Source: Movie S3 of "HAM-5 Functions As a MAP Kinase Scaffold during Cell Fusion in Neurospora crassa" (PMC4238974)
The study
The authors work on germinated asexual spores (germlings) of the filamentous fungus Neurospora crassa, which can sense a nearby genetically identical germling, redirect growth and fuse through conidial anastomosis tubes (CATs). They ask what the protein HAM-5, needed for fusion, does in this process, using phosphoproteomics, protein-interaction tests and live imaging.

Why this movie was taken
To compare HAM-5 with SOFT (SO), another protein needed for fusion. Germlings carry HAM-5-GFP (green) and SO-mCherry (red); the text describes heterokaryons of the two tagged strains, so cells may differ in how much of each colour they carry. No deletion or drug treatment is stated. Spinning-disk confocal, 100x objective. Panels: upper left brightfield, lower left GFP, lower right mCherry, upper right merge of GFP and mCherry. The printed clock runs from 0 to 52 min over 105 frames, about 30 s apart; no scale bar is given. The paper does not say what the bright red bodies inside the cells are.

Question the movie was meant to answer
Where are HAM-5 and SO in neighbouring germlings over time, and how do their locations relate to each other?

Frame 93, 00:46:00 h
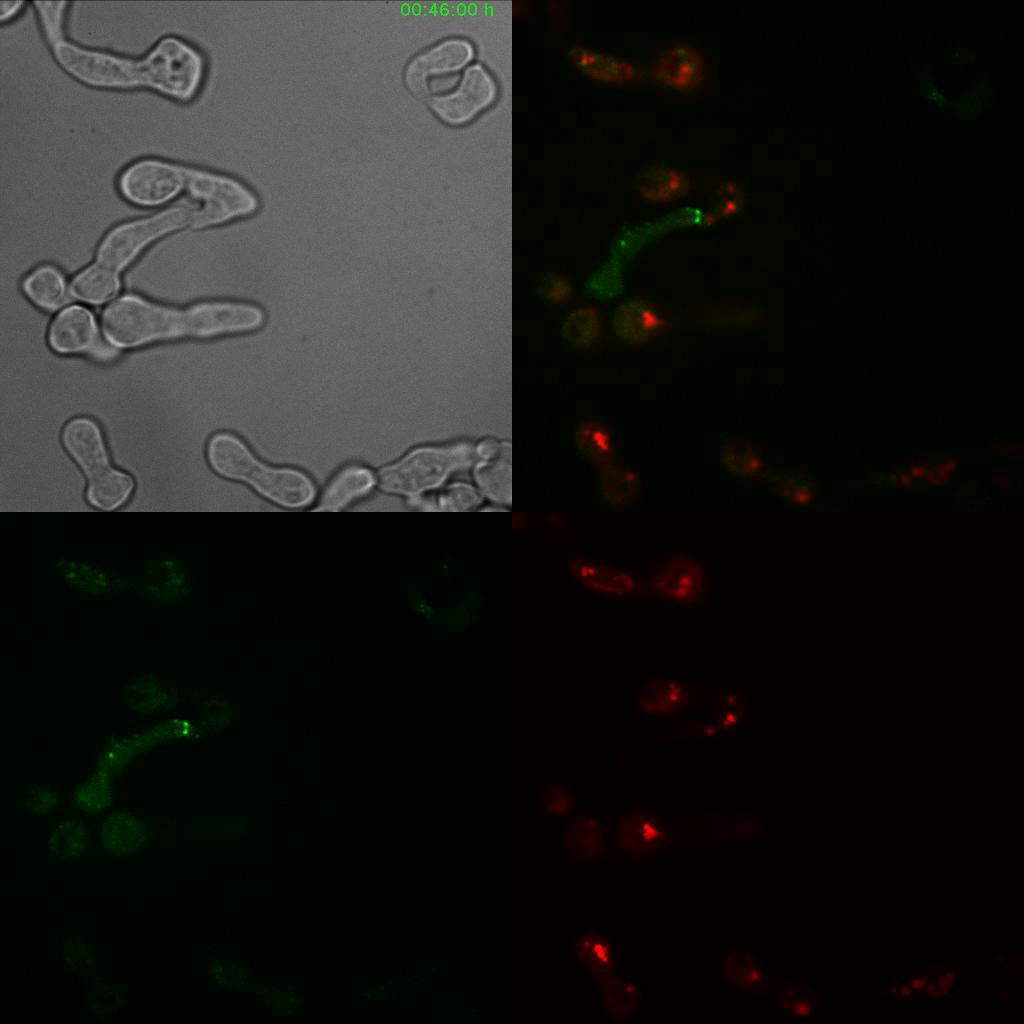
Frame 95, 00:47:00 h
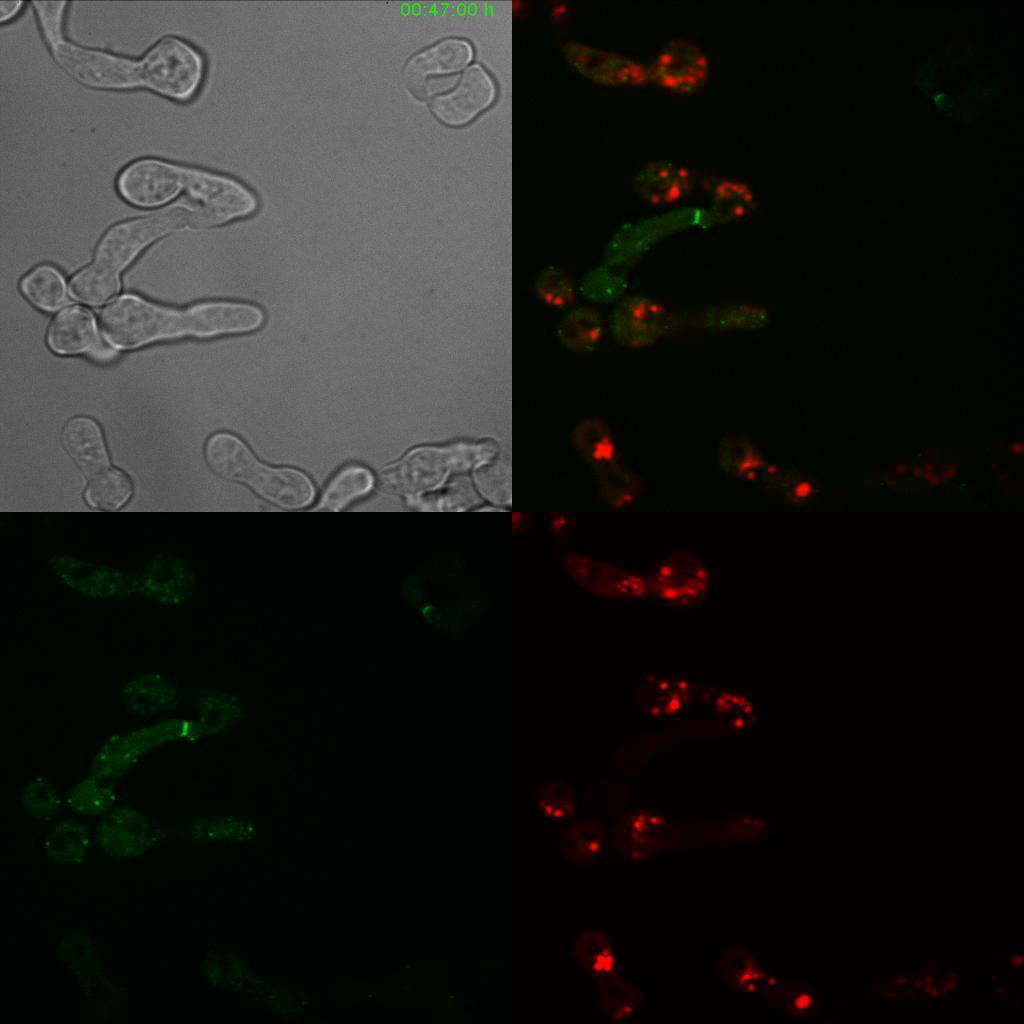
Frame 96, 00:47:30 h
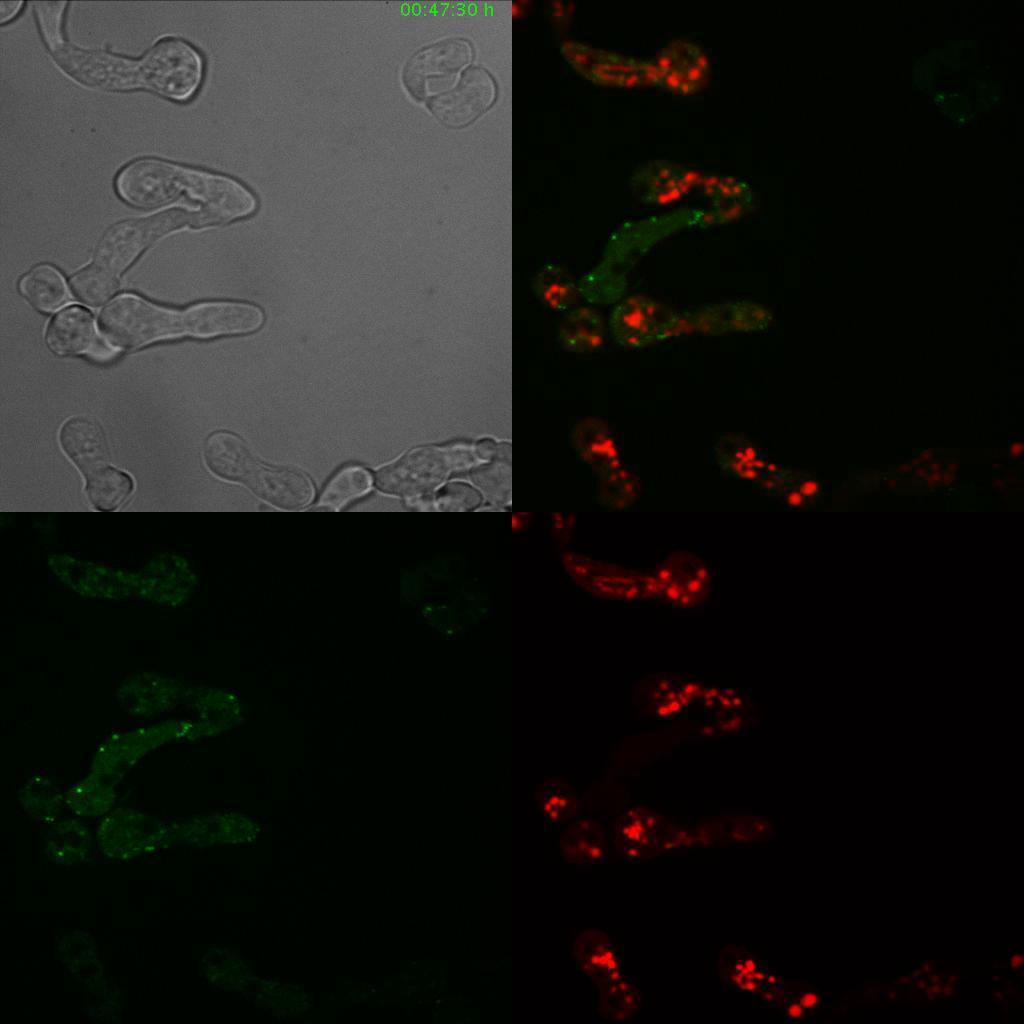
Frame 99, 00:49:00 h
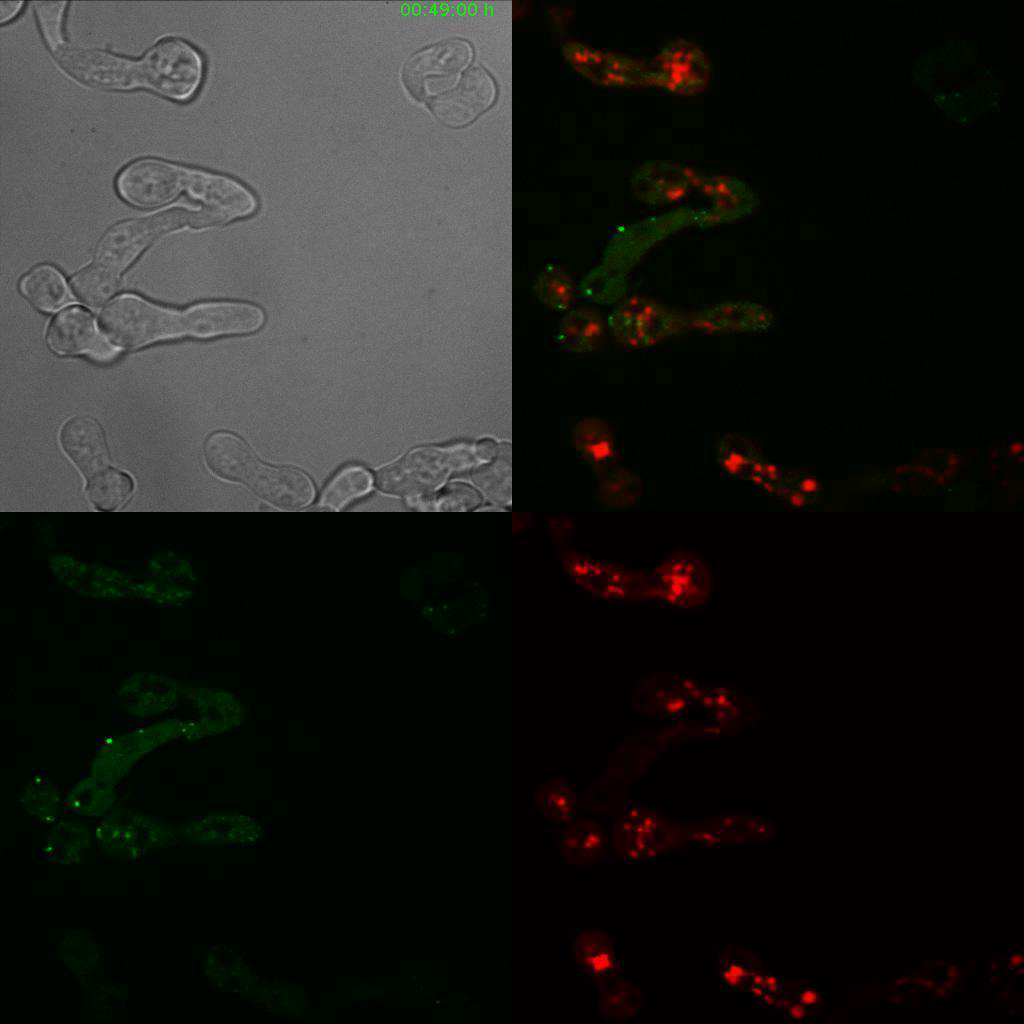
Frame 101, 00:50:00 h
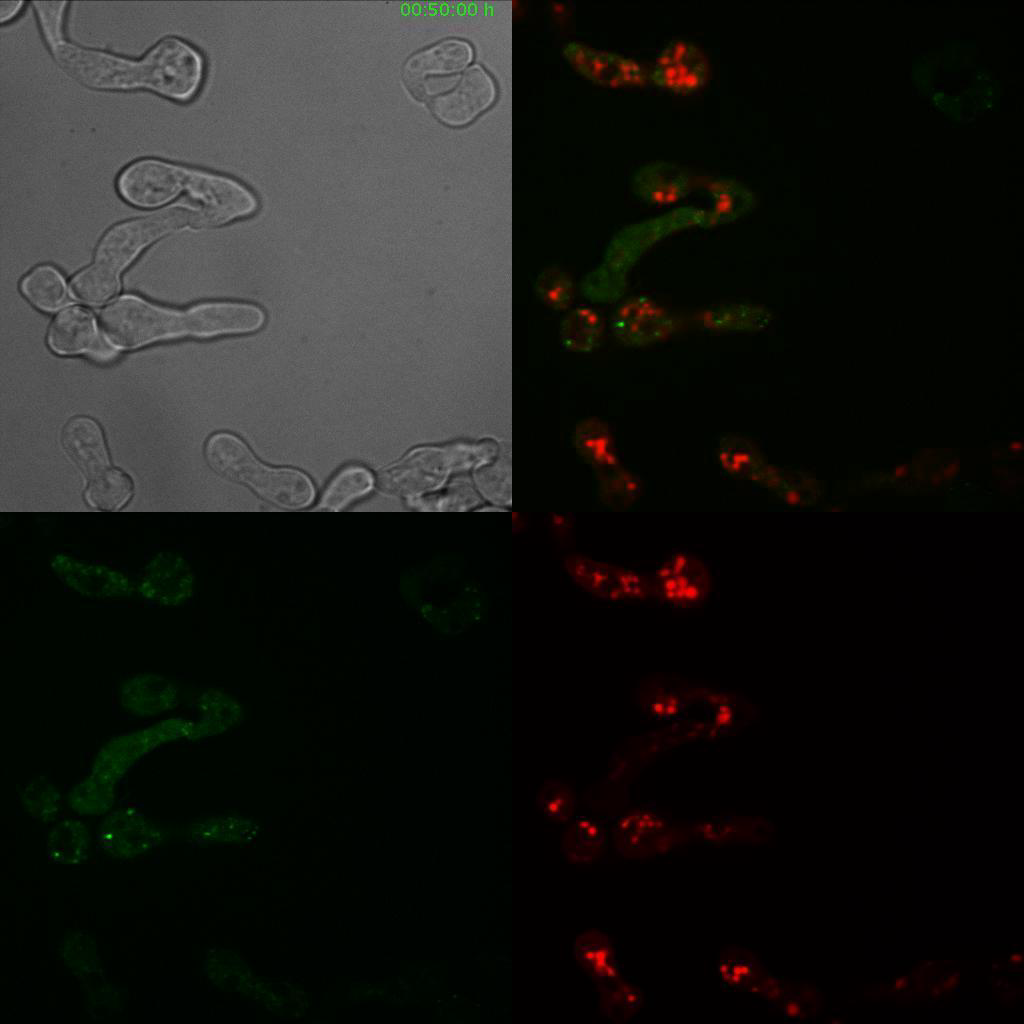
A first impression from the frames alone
A full HAM-5 assembly round begins at the contact as cytoplasms start to mix. Seen: smooth mCherry enters the formerly SO-poor tube from about frame 91, just as a HAM-5 bar forms at the contact. The bar breaks up and disperses by about frame 101, so one round runs during mixing. Established: alternating recruitment is thought to serve communication between separate partners. Inference: the oscillator may not need two separate cytoplasms, or this assembly has a separate role in pore opening or maturation.

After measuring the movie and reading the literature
Fusion scaffold reassembles as two fungal cells merge
In one pair of fusing fungal germlings, the signalling scaffold HAM-5, no longer detectable at the contact, formed one more short-lived bar there within about a minute of the first sign that the two cell contents were mixing; what triggers the bar was not tested.

What could not be tested comes first: the cause. One fusion is resolved, at 30 s steps, with 7.5 min of film after it. Whether pore opening starts the HAM-5 round, or a due round happened to run through it, needs many fusions aligned to transfer.

What is seen. A tube rich in HAM-5-GFP with almost no SO-mCherry meets a bent, SO-rich partner. Red in the tube stays at the display floor for 89 frames, rises beside the contact at frame 90, reaches the mid tube and spore body a frame or two later, and levels off near frame 96; green falls in the tube and rises in the partner. This is cytoplasmic transfer, and frame 90 is its latest date because compression may hide a trickle. HAM-5 had formed crescents at this contact twice. By frame 89 the contact was no brighter than cytoplasm. A straight bar is detectable from frame 91, peaks at 94 and is in fragments from 96. The break-up overlaps a focus step, so the end is less secure than the start.

Counts. A HAM-5 bar is present during dye equalisation in 2 of 2 marked germling fusions (this movie and S2). That it re-forms after absence is shown in 1 of 2: in S2 the contact was already bright just before, and the brief loss coincides with a focal change.

Reading. Earlier rounds came every 9-10 min, this one after 7.6 min, 2.2 instead of 4.0 min wide. Three of five non-pair regions fired 1-2 min later, which suggests a round was nearly due; the other two showed none, which speaks against a field-wide schedule. I favour a nearly due round running through fusion (about 70%), with a pore-triggered or pore-advanced round as main rival (about 25%).

What is known. The paper says HAM-5 remains at the germling contact until mixing; this pair departs from that, while S1 and S2 are compatible with it. The paper already shows HAM-5 oscillation coordinated for 30 min after hyphal fusion, which covers the reader's main inference. EOP-1 in germlings keeps oscillating at the contact and then in phase in the fused unit. Single hyphae of another fungus oscillate alone. Two likely relevant papers could not be opened.

What is left is the timing of one HAM-5 round against transfer in one germling pair: a new case of a known behaviour.

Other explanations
1. Pore opening triggers or advances the assembly (repair, maturation, pore-edge role), about 25%. For: onset within about one frame of detected transfer, early and short round, straight bar unlike the earlier crescent. Against: crescents formed here in two rounds before any transfer; 1 event; width confounded by focus.
2. The HAM-5 bar opens the pore, about 4%. In this round mCherry is already in the tube (frame 90) before the bar is detectable (frame 91). The two earlier contact rounds could still have prepared the pore; not tested.
3. The red rise is out-of-focus light, bleed-through or display, about 1%. Flat background, spread from the contact, reciprocal GFP change, later entry of red bodies, onset before the focus step.
4. Independent of these: the bar's apparent end is partly a focus artefact, about 20%. Fragments are seen and no bar returns as brightfield contrast recovers.

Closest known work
Nearest: PMC4238974 (source, opened, passages): HAM-5 keeps oscillating after hyphal fusion, and sits at the germling contact. PMC13075794 (2026, opened, passages): in germlings GFP-EOP-1 keeps oscillating at the contact point after contact and the fused unit then oscillates in phase (n=9); other protein, no alignment to transfer seen.
PMC4239118 (opened, passages): HAM-5-GFP oscillates at tips then accumulates at the contact; nothing on transfer in the passages read. PMC10522335 (opened, passages): single hyphae of another fungus oscillate without a partner. PMC12561907 (opened, passages): CSR-3 and pore stability; no HAM-5 timing seen. PMC2780775 and PMC4858782 could not be opened and may hold a closer case.
Left as new: only the timing of one HAM-5 round against dye transfer in one germling pair.

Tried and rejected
Bleed-through, drift, gain and focus as causes of the red rise: rejected. HAM-5 staying at the contact until mixing: not so in this pair, but S2 frames 45-49 are compatible with it. Movie S2 as proof of a fresh start: rejected, focal changes. Movie S1 as a replicate: no transfer marker; in its late frames (161-182) both cells show puncta together with no full contact bar, which is what the paper's text predicts after mixing. Synchronous partner puncta as evidence of coupling by mixing: weak, because three other regions fire then too and the partner had little GFP beforehand.

